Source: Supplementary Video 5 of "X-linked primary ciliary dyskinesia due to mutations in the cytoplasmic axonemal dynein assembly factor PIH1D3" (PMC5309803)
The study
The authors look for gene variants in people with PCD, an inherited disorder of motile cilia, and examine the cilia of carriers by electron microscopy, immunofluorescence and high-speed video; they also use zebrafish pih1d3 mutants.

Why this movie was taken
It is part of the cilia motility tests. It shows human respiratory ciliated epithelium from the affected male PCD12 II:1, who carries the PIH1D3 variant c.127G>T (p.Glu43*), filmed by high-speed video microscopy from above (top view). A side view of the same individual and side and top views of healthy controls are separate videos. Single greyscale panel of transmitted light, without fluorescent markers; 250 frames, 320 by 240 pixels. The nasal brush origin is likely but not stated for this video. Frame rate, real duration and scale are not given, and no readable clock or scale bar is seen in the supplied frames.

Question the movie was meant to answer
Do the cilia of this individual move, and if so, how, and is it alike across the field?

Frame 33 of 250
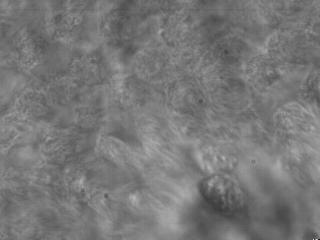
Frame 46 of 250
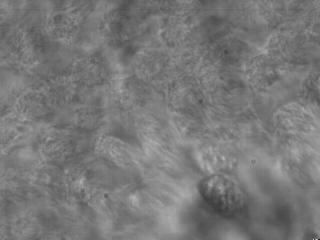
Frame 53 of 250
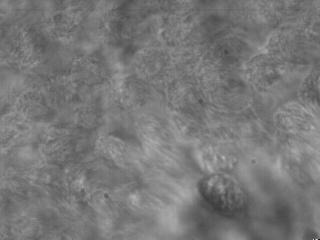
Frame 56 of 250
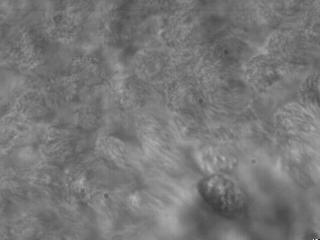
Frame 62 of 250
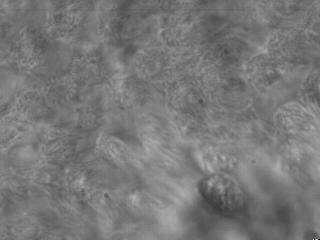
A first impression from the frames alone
The arcs' rhythm seems to slow slightly during the movie while the quick tuft's does not. The turn frames recorded in the notes for the arcs are 29, 66, 103, 141, 179 and 218 in one direction, giving cycles of 37, 37, 38, 38 and 39 frames. In the other direction they are about 48, 85, 121, 159, 198 and 238, giving 37, 36, 38, 39 and 40. Both series lengthen. The quick tuft's same-direction turns (11, 40, 68, 97, 125, 153, 181, 209, 236) give 29, 28, 29, 28, 28, 28, 28 and 27, so it is steady or very slightly faster. A change in frame rate would alter both in the same sense. Inference: one cell group may be losing ATP, warming or cooling differently, or meeting more mucus load, while its neighbour is not. Turn times are uncertain by about a frame or two, so the trend is suggestive only.

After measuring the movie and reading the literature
Slight cilia slowing: likely ordinary drift in rhythm
One patch of a patient's cilia beats about 6 to 10 percent slower by the end of a roughly six-beat clip while another does not, but about three in ten well-measured patches in a healthy top-view movie change as much, so it is no evidence that those cells are failing.

The question was whether one group of patient cilia, seen as nested arcs, slows during the movie while a quicker group keeps time, and whether this hints at failing energy, temperature change or mucus load.

Two things speak against the finding. The neat series of lengthening intervals does not return when the arcs are tracked; cycles run 39, 41, 33, 38, 41 and 33, 40, 40, 40, 39. And the upper arcs do not slow.

What is seen is smaller. The field is a patchwork with periods from about 28 frames to above 50. A whole-signal fit of the arcs gives a 6 to 10% fall in frequency, with periods of 37.3, 38.0 and 39.2 frames in successive thirds, present in 6 of 8 overlapping sub-blocks. The quick tuft gains about 4% in 12 of 12 sub-blocks. With the arcs' own noise a steady rhythm is recovered to within 0.023, so the difference is more than measurement error.

The comparison is what other cilia do. Counting only patches measured to within 0.03, changes of at least 8% occur in 13 of 44 patch-windows of the healthy top view and 3 of 13 patches of this movie; slowing of at least 6% occurs in 12 of 44 and 4 of 13. My first, looser survey put the healthy figure at 43 to 46%, which noise had inflated. The healthy side view is steadier, 1 of 18, so such wandering is not universal. Patches move both ways in one file, which excludes a camera change.

The best account is ordinary wandering of the beat period, at about 70%. Mixing of neighbouring groups with slightly different periods is possible, since the arcs' motion is less pure than the quick tuft's. Whether the slowing would have gone on is untested. In the healthy top view 0 of 2 well-measured slowing patches slowed again in the next window, too few to decide. Energy, temperature and mucus were not measured, and nothing supports them. If the movie ran near 500 frames per second, which is inferred, it lasts half a second.

Correlated wandering of beat intervals is described for algal flagella, and frequency patchworks for zebrafish nose. The paper mentions jittery beating but, in the text passages found, Figures 2 to 4 and the full supplement, no period drift. Whether patient cilia wander more than healthy ones cannot be told from one movie of each view.

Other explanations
1. Two neighbouring groups of slightly different period mixing in the arcs region, giving an apparent drift (about 15% as main cause). For: upper arcs 39-40 frames, lower 37.5; neighbours at 31, 40 and 52-57; leading mode only 0.70-0.78 of band variance against 0.93 in the quick tuft. Against: not separated directly; lower blocks agree with each other.
2. No real change: reading error and selection of one series (about 10%). For: irregular tracked turns, no slowing in the upper half. Against: whole-signal fit 2.5 to 4 measurement SDs from zero.
3. Progressive energy loss, temperature change or mucus load in the arc cells (about 4%). For: nothing here tests it, since there is no energy, temperature or mucus readout. Against: similar drift in healthy cilia. If filmed near 500 frames/s (inference only: 38-40 frames would be 12.5-13.2 Hz, near the 12.6 Hz of) the clip is about 0.5 s.
4. Frame-rate change or dropped frames (about 1%). Against: well-measured patches drift both ways in one file, no repeated frames.

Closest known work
Nearest: PMC7616081 (opened, passages): control Chlamydomonas flagella show noisy interbeat intervals with long correlated fluctuations. Same: beat period wanders without an imposed cause. Differs: algal flagella, very long records. Left as new: only that one human PIH1D3 patch shows it over six beats.
PMC3973360 (opened, passages): flagellar phase deviates from a constant rate over about 30 s.
PMC9940908 (opened, passages): zebrafish nose has patches of different beat frequency, map relatively constant over 10 min; not cycle by cycle.
PMC8305583 (opened, passages): human nasal frequency rises over hours to days after sampling; other time scale and direction.
PMC3562218 (opened, passages): quantitative beating in PCD; passages read do not treat within-clip drift.
PMC3663725 (abstract only): beat-by-beat frequency in human nasal cilia.

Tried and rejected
Optical-flow turns on the arcs: too noisy to show or exclude a 0.5 frame-per-cycle trend. Frame-rate artefact: rejected. First survey of drift in all periodic patches overstated how common drift is; replaced by the error-matched count. Persistence of drift: too few well-measured patches in the control (8 and 5 pairs) to settle, and not testable in the 250-frame patient movie. Half-window fits of the arcs hit the search limit for frames 1-125 and were not used. The arcs' mixed frequencies were not unmixed.

